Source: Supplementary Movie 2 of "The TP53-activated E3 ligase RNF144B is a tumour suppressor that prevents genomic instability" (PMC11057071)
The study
The authors reduce or remove RNF144B in mouse embryonic fibroblasts (MEFs) and human lung cells that express oncogenes, and test what this does to growth, DNA repair, the cell cycle and mitosis. Control and TRP53-knockdown cells are used for comparison.

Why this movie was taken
It is one of the live recordings of mitosis. The cells are MEFs expressing E1A and HRas G12V plus an shRNA against Rnf144b (probably line MEF 1.01, which the related figure names). They were held in G2 for 18 h with 15 µM RO-3306, a CDK1 inhibitor, then released by changing the medium just before imaging. DNA is stained with siR-Hoechst, shown in white on black. Single panel, live confocal imaging, one image every 4 min according to the methods; 53 frames. No clock or scale bar is printed. The paper does not say what the small, compact bright spots outside the nuclei are.

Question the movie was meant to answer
How does a cell with reduced RNF144B go through mitosis after release from the G2 block, and how is its DNA distributed at the end?

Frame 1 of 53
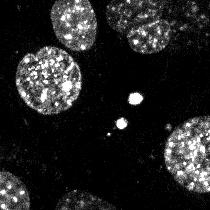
These fibroblasts are poised at the G2/M boundary, with their DNA still enclosed in nuclei. RO-3306 blocked CDK1, so cells that had replicated their DNA could not enter mitosis. After washout, cyclin B–CDK1 should become active, driving chromosome condensation and nuclear envelope breakdown. The spindle then has to attach every sister-chromatid pair to opposite poles before APC/C triggers separation. RNF144B is an E3 ubiquitin ligase induced by p53; the experiment asks whether cells with less of it, under E1A and HRas G12V drive, still share their DNA evenly. siR-Hoechst shows only DNA, so spindle and cell borders must be inferred.

No cell in view has clearly entered mitosis. The nuclei keep smooth, sharp outlines, and their bright foci are mostly chromocentres, the clustered AT-rich pericentromeric heterochromatin typical of mouse cells. The two largest nuclei, one notched and rounded, the other cut by the field edge, probably hold replicated or even polyploid genomes, though area in one optical section cannot measure DNA content. The notched nucleus has dense peripheral chromatin and many small foci, which could be early condensation, but one frame cannot establish that. The compact bodies between nuclei stain intensely and evenly; they may be pyknotic DNA from a dying cell, but their origin is unknown.

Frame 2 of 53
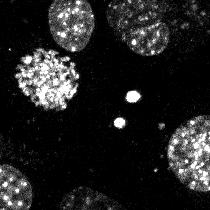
The notched cell has entered mitosis: within one 4-min interval its chromatin has condensed into a crowd of short, bright chromosomes, which supports reading the dense foci in the first frame as early condensation. The smooth peripheral rim and the notch are gone, and separate chromosome ends now form a ragged edge with dark gaps. The nuclear envelope has therefore probably broken down, placing the cell in late prophase or early prometaphase, although no envelope marker confirms it. Such a fast change fits the switch-like activation of cyclin B–CDK1 once RO-3306 is removed, with condensins compacting the DNA and lamin phosphorylation dismantling the lamina.

The chromosomes still fill nearly the old nuclear area, with no plate, so spindle microtubules have not yet gathered them. Their large number hints at a polyploid genome, but they cannot be counted here. The neighbouring nuclei, including the other large one, remain in interphase, so entry after release is not simultaneous.

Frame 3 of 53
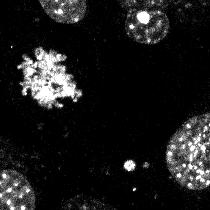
The dividing cell is now in prometaphase: its chromosomes are being drawn together from the space the nucleus occupied. The round crowd of frame 2 has become a denser, irregular mass with indented sides, and thicker chromosome arms stick out at its edge. This loss of the nuclear outline strengthens the case for envelope breakdown. Microtubules and kinetochore motors such as dynein and CENP-E are probably capturing and moving the chromosomes, while condensin keeps shortening them. There is still no plate, so many kinetochores probably lack stable bipolar attachment and the spindle checkpoint should be restraining APC/C. The uneven, roughly three-sided outline could reflect more than two poles, but ordinary early prometaphase can look the same.

The other nuclei remain in interphase. If they are the same objects, the two compact bodies have travelled more than a nuclear diameter in 4 min, one now overlapping a nucleus, so they are probably loose debris rather than chromosomes shed by this cell.

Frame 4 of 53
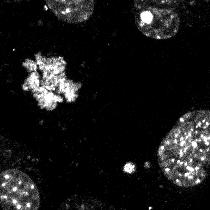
The dividing cell is still in prometaphase, and its spindle is now gathering the chromosomes into groups instead of one plate. Arms that stuck out singly have been drawn into four or five blunt lobes joined at the centre, with clefts between them and fewer internal gaps. Chromosomes that share a set of poles tend to line up together, so a branched mass like this is what three or more poles would produce, each pole probably sitting in an indentation. That strengthens the multipolar reading from the last frame. A bipolar spindle still congressing a very large chromosome set, or a tilted plate cut by one optical section, remains possible. No sisters have separated, consistent with a checkpoint still holding back APC/C.

The large neighbouring nucleus keeps its smooth edge and discrete chromocentres, so it remains in interphase. The compact body over the upper nucleus shifted less than that nucleus did, so it probably lies outside it; the other barely moved, making free-floating debris less certain.

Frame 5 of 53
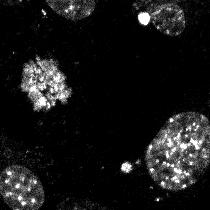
The dividing cell is still in prometaphase, and its chromosome groups have not held their arrangement. The lobes of the last frame have largely merged into one blunter mass, the longest arm has drawn back, and the deep clefts have given way to small internal gaps. Kinetochores were probably still swapping attachments, with Aurora B releasing faulty ones, while motors pulled outlying chromosomes inward. A stable multipolar plate should have kept its branches, so this weakens that reading without excluding it: the mass may have turned, or the section may cut it at another level. With no plate and no sister separation, the checkpoint is probably still active.

The neighbours remain in interphase. Their nuclei moved in different directions, so this is cell or nuclear movement rather than stage drift; the large one slid further into view with its chromocentres intact. The upper nucleus has moved clear of the compact body, confirming that the body lay outside it.

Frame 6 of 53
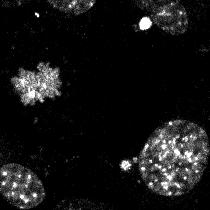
The dividing cell is still in prometaphase, and its spindle is packing the chromosomes more tightly: the internal gaps have closed and the mass has shortened along one axis while keeping its width. Kinetochore motors and growing microtubule attachments are probably drawing in the last loosely held chromosomes.

Blunt lobes and opposing clefts have reappeared around the edge, so the merging in the last frame was not a lasting step towards one plate. Several poles pulling on separate groups would explain this, but so would a bipolar plate seen face-on or tilted, as chromosome arms also fringe such a plate. The brightest cluster stays near the same edge as the whole mass shifts, suggesting that part of the arrangement persists. No sister sets have separated, so there is no sign of anaphase.

The large neighbour, now almost entirely in view, keeps its smooth edge and discrete chromocentres, so it remains in interphase. Its outline is far larger than the smaller nuclei, fitting a possible polyploid genome.

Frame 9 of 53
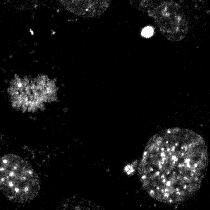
The dividing cell is still held before anaphase, and over these 12 min its chromosomes settled into a steadier arrangement instead of packing further. The separate lobes have softened into a broad mass of similar overall width, with denser chromatin around a patchy, darker centre. Bipolar spindles seen end-on often make such a rosette, with kinetochores facing inward and arms outward, so this favours a tilted or face-on plate. However, an upper cleft and an indentation on the opposite side have persisted, so extra poles are not excluded. The dense cluster of frame 6 spread out and disappeared, so it was not the lasting landmark I suggested.

About 28 min after visible entry, no sister sets have separated. The checkpoint is probably still restraining APC/C, but this is not yet clearly a delay, as normal mitosis can take this long.

The neighbours remain in interphase. The compact body beside the large nucleus kept close to it as the nucleus shifted, so it may belong to that cell.

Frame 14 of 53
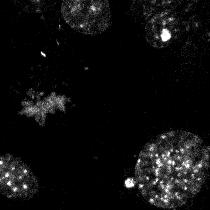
The dividing cell is still held before anaphase, and its spindle has now drawn the chromosomes into a branched plate. The upper cleft first deepened until the mass formed a V around a chromosome-poor space. The chromosomes then regrouped as an oblique band, with one blunt branch on its lower side and a fainter one above. A rosette turning edge-on could become a band, but would not easily gain side branches. The single face-on plate I favoured in the last note now looks less likely, and three or more poles, each probably sitting between branches, more likely. Spindle staining would be needed to prove it. The mass is also dimmer, so part of it may lie outside the section.

About 48 min after visible entry, no sister sets have separated. This begins to look like a checkpoint delay, probably from unstable attachments, though no control cell is in view.

The neighbours remain in interphase; the large nucleus keeps its chromocentres.

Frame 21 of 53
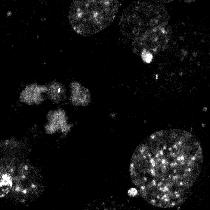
The dividing cell has entered anaphase and pulled its chromosomes in at least three directions, which settles the earlier doubt: this spindle was multipolar. The side branches first faded into a smoother curved band, probably one slice through a more complex plate. The band was still closed 64 min after visible entry; by 68 min it had opened into a three-lobed ring, and within 4 min more the lobes had parted into separate masses. Such rapid separation suggests APC/C activation and separase cutting cohesin. It need not mean that every attachment was correct: in human cancer cells, multipolar anaphase followed a prolonged metaphase and often began with MAD2 still on centromeres and some sisters unseparated, so the checkpoint may be bypassed rather than satisfied (PMC2289843).

A fourth, fainter mass now lies between the upper two and touches one of them. It is smaller than they are and carries about half to two-thirds of their signal in this section. It could be a fourth set coming into focus, or chromosomes lagging between poles. Either way, an even two-way share now looks very unlikely. Extra centrosomes are a plausible cause, but neither they nor the role of RNF144B can be tested here.

A lumpy mass over the left-edge nucleus came into view and brightened over the last 12 min; it is too incomplete to identify. The large neighbour remains in interphase.

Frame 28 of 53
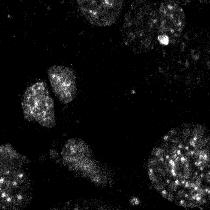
The three large chromosome sets have exited mitosis and become interphase-like nuclei, so this cell's DNA now lies in at least three daughter nuclei instead of two. Within about 20 min the ragged masses rounded up; they then enlarged, gained smooth edges and regained internal foci. Falling CDK1 activity and phosphatases probably allowed decondensation and envelope reassembly.

The fourth mass did not steadily shrink: about 12 min into this interval it was again a rounded body with roughly half the area of either upper set. It then sank behind or against the right-hand set, leaving a small bridge-like edge between the two. It disappeared within 4 min as the left set's outline widened by more than half. A fourth set overlapping the left nucleus, or merging with it, fits that sudden gain better than a few lagging chromosomes, though part may have left the section. A faint body beside the lower nucleus could be a micronucleus.

The upper nuclei lie side by side while the lower one has moved away and stretched, perhaps as its cell spread or because it is two overlapping nuclei. A binucleate and a mononucleate daughter are possible, but cytokinesis cannot be seen.

The bright mass over the left-edge nucleus passed out of view. The large neighbour remains in interphase; its compact body separated from it, weakening my suggestion that they belonged together.

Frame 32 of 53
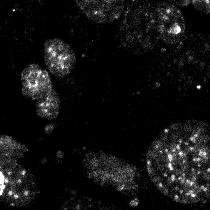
The daughter cells are spreading apart in interphase, and a fourth chromatin body is emerging beside the left upper nucleus. That nucleus, which had only a blunt tail, developed a waist over about 8 to 12 min and now shows a large and a small lobe, each with its own foci. The small lobe covers about half the area of the large one, as the fourth mass did beside its neighbours soon after anaphase, and it emerges from the nucleus that widened when that mass disappeared. Interphase nuclei do not normally divide, so the small lobe is probably that fourth set, now a nucleus sliding out from an overlap. One end of a single nucleus that formed around two unevenly gathered chromosome groups remains possible.

The lower nucleus moved away and became broader and more diffuse. The faint body once beside it stayed behind and shifted with the upper nuclei, and another faint body lies between. They are possible micronuclei, but could be debris.

The large neighbour remains in interphase. The bright mass over the left-edge nucleus, or one like it, is back at the field edge, still too incomplete to identify.

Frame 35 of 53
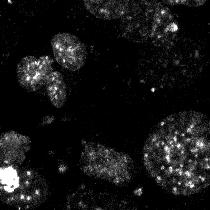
The upper daughter nuclei remain in interphase while the lobed one keeps being remodelled. Its small lobe swung from the lower end to the flank of the large lobe in 4 to 8 min, lengthened, and now meets it only at a narrow contact. Such independent movement favours a separate nucleus sliding past its neighbour, pushed by the cytoskeleton, though a flexible chromatin neck remains possible. The large lobe also developed a bulge and a notch, so it too may be lobed or two overlapping nuclei. A multipolar anaphase that gathered chromosomes into uneven clusters would leave such nuclei.

The lower daughter nucleus stays intact and diffuse. One faint body kept pace with the upper nuclei, fitting a micronucleus; the other moved away from them, so its origin is less certain.

The bright mass entered alongside the left-edge nucleus. Its compact, lumpy form suggests pyknotic DNA, perhaps engulfed, but saturation hides any chromosome structure. The large neighbour remains in interphase.

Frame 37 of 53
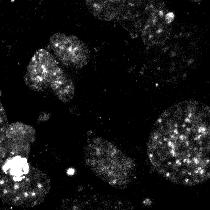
The upper daughter nuclei remain in interphase, and the lobed one is still being reshaped as its cell moves. Within 8 min its large lobe lost the bulge and notch seen in frame 35 and became a smooth, tapered body, so that notch was probably a passing deformation of one soft nucleus, not two overlapping ones as I suggested. The small lobe drew back against it, and their contact is now broad. This weakens the case for two separate nuclei, although renewed overlap would look the same.

The bright mass is now fully in view and moved with the left-edge nuclei, fitting dead-cell DNA engulfed by or stuck to that cell. Its scalloped edge could also come from condensed chromosomes, but it has not rearranged. A faint body between these nuclei and the lower daughter became an intense, even sphere within 4 min. It probably entered the focal plane, and such dense staining suggests a pyknotic fragment more than a micronucleus. The large neighbour remains in interphase.

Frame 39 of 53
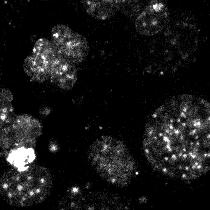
The daughter nuclei remain in interphase, and the two upper ones have been pushed together into a four-lobed cluster. The gap between them stayed open for the first 4 min, then closed along much of its length as the small lobe swung against the right-hand nucleus. No dark strip of cytoplasm now separates them there, which fits nuclei sharing one cell, moved by its cytoskeleton, although thin overlapping cells could look the same.

The large lobe's notch has returned, and the right-hand nucleus has also become indented. Dismissing that notch as a passing deformation was therefore too quick: it may be a lasting fold coming in and out of view, from envelopes re-formed around unevenly gathered chromosomes.

The bright sphere either travelled about two of its own diameters in 4 min and dimmed, or left the focal plane while other bodies entered. A fainter body brightened nearby. This favours mobile dead-cell fragments over micronuclei. The bright mass moved with the adjoining nucleus without forming a plate or separating, so pyknotic DNA remains likelier than mitosis. The large neighbour remains in interphase.

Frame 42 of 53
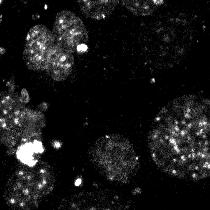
The daughter nuclei remain in interphase, and the upper cluster has loosened again as its cell or cells move. Over 12 min the large lobe's notch smoothed away and a cleft reopened between it and the right-hand nucleus, leaving three smooth ovals that meet at one junction. The small lobe still touches both. Reversible contact suggests separate, soft nuclei pressed together by the cytoskeleton, probably in shared cytoplasm, and makes a lasting fold less likely than I suggested. Three bodies here plus the lower daughter would fit four unequal products, but a hidden chromatin neck cannot be excluded.

The faint body that had kept pace with the upper nuclei fell behind as they moved on and now abuts the advancing left-edge nuclei, which weakens its case as a micronucleus of this division. An intense compact body appeared against the right-hand nucleus within the last 4 min, without that nucleus shrinking, so it probably drifted into focus rather than budded off. The bright mass opened into a C shape but stayed in one piece, still favouring dead-cell DNA. Beside the left-edge nuclei, a small rim-stained body could be a micronucleus, though not one traceable to this division. The large neighbour remains in interphase.

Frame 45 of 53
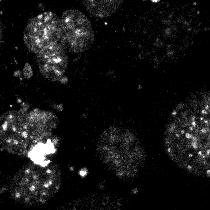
The daughter nuclei remain in interphase, and the upper cluster has swapped contacts as its cell or cells move. Over these 12 min the two larger nuclei closed the cleft between them, while the small lobe swung away from the right-hand nucleus and lined up beneath the left one along a broad boundary. This lobe has repeatedly returned to the left nucleus, so a lasting chromatin connection deserves more weight than I gave it; separate nuclei packed into shared cytoplasm would look similar.

The small rim-stained body left the left-edge nuclei and now sits near the small lobe. That weakens its link to those nuclei, and it could be a micronucleus of this division or a mobile DNA fragment. Another faint body came into view beside the small lobe and touched its free tip within the last 4 min; its origin is unknown. The intense body touching the right-hand nucleus vanished within 4 min, supporting passing debris. The C-shaped mass still moves with its neighbours without separating, as dead-cell DNA would. The lower daughter and large neighbour remain in interphase.

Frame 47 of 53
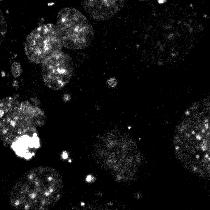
The daughter nuclei remain in interphase, and the upper three have become easier to tell apart as their cell or cells move. Over these 8 min the small lobe shifted away from the left nucleus and rounded up, and the broad boundary between them narrowed to a short contact with a cleft on each side, while the left and right nuclei stayed joined. Such rounding fits a separate nucleus with its own envelope, so it tempers the weight I gave in the last note to a chromatin connection; a short neck could still hide in the contact. Four unequal products again looks the likelier outcome.

The rim-stained body moved away from the small lobe, weakening its case as a micronucleus of this division. The faint body at the lobe's tip parted from it but stayed close. The C-shaped mass travelled with the upper left-edge nuclei as the lower one parted from it, so dead-cell DNA engulfed by or stuck to the upper cell fits best. It has still not reorganised as mitotic chromosomes would. The large neighbour keeps its chromocentres.

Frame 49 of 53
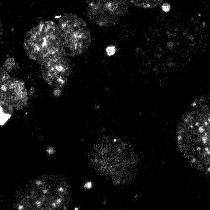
The daughter nuclei remain in interphase while the upper group repacks again. Its nuclei held their arrangement for the first 4 min. The right-hand nucleus then swung down along the left one, deepening their contact, and the small lobe lost its rounded outline, tapering as its boundary with the left nucleus broadened. Soft nuclei pressed together by the cytoskeleton would do this, so the rounding in the last note was not lasting evidence for a fully separate envelope, and four products remain likely but unproven.

The faint body that had parted from the small lobe touched its free tip again within 4 min and stayed there as the lobe narrowed. It could be a micronucleus carried in the same cell, though contact alone cannot exclude debris.

The upper left-edge nuclei barely moved at first, then shifted most of a nuclear diameter with the bright mass still attached while the lower nucleus moved the other way. This supports dead-cell DNA carried by a migrating cell rather than stage drift. The lower daughter and large neighbour remain in interphase.

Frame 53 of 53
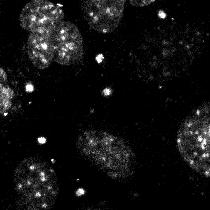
The daughter nuclei end the movie in interphase, about 2 h 15 min after anaphase, and the upper ones are still rolling past one another. The right-hand nucleus left the left nucleus's flank, opening a cleft by 8 min, then settled against the small lobe, until all three met in a compact trefoil. The small lobe kept a rounded free end, but its broad boundary with the left nucleus never opened. The lower daughter is one elongated nucleus with clearer foci.

The faint body parted from the lobe's tip, was replaced at the same spot by an intense one, probably the same body coming into focus, and this moved off by more than its own width, so my micronucleus suggestion looks weaker. The bright mass left view with its neighbours.

The multipolar anaphase thus gave at least three unequal nuclei, probably four. Reduced RNF144B may contribute, but oncogene-driven extra centrosomes could too, as could the G2 block itself: in other cells, centrioles disengage and reduplicate within several hours of reaching G2 under RO-3306 (PMC4560806). One cell without controls cannot decide. The large neighbour never visibly entered mitosis.

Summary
CDK1 drives chromosome condensation, the spindle attaches chromosomes to its poles, and the checkpoint restrains APC/C until attachments suffice. After RO-3306 washout, one fibroblast entered mitosis by 4 min, its nucleus becoming a crowd of condensed chromosomes. Over the next hour the chromosomes gathered into a shifting mass, lobed at 20 min and a branched plate at 52 min. No anaphase began during this hour, probably because the checkpoint was still active. Between 68 and 72 min a curved band opened into a three-lobed ring, and by 76 to 80 min it had separated in at least three directions, with a smaller fourth mass between the upper two. By 108 min the three large sets had decondensed into interphase-like nuclei and the fourth mass had disappeared as the left upper nucleus abruptly widened. By 124 min a small lobe about half the size of that nucleus had emerged beside it, probably the fourth set coming out of an overlap. The upper nuclei repeatedly rolled past one another while the lower one stayed apart. At 208 min three bodies formed a trefoil above one elongated nucleus, giving at least three, probably four, unequal products. No other cell visibly divided.

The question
This RNF144B-depleted cell entered mitosis promptly, spent about 70 min before chromosome separation and divided its DNA unequally through a multipolar anaphase. The movie answers clearly for how this cell divided: frame 14 shows the branched plate, frame 21 the multidirectional separation and frame 28 three separate nuclei. It answers only partly for the final distribution. Frames 21 to 32, 42 and 53 favour four nuclei, but a chromatin link could persist, and neither DNA content nor cell borders were measured. It does not show that RNF144B loss was the cause, since the oncogenes or the 18 h G2 block could also produce extra poles (RO-3306 arrest lets centrioles reduplicate in other cells, PMC4560806), and there is one dividing cell and no control. Among the study's companion recordings, a TRP53-knockdown movie also shows two multipolar divisions, so this outcome is not unique to RNF144B depletion. If those movies share the 4 min interval, two bipolar TRP53-knockdown divisions took about 35 to 40 min from condensed prometaphase to separation and the two multipolar ones about 40 to 90 min, so the timing here fits a multipolar spindle. None of the movies available for comparison shows a cell without a knockdown.

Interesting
First, the chromosome mass alternated between lobed and compact forms before anaphase (frames 4 to 14). Spindle poles may have been clustering and separating again, although rotation could mimic this; multipolar human cancer cells also switch plate polarity several times during a prolonged metaphase (PMC2289843), so confidence is moderate. Z-stacks with labelled tubulin, centrin and kinetochores would test it.

Second, the upper nuclei kept exchanging contacts but stayed together, while the lower one stayed apart (frames 28 to 53). Cytokinesis may have failed between some sets, leaving a multinucleate daughter; confidence is moderate. A membrane marker with a nuclear envelope marker would show shared cytoplasm and any chromatin neck, and longer tracking would show whether these nuclei later enter mitosis together.

Third, the large neighbour, with its many chromocentres, remained in interphase for 208 min. It may be a polyploid cell that was in G1 or S, or held in G2 by DNA damage; confidence in any one is low. Cyclin B1 and FUCCI reporters, whole-nucleus DNA measurement and γH2AX staining would separate these.

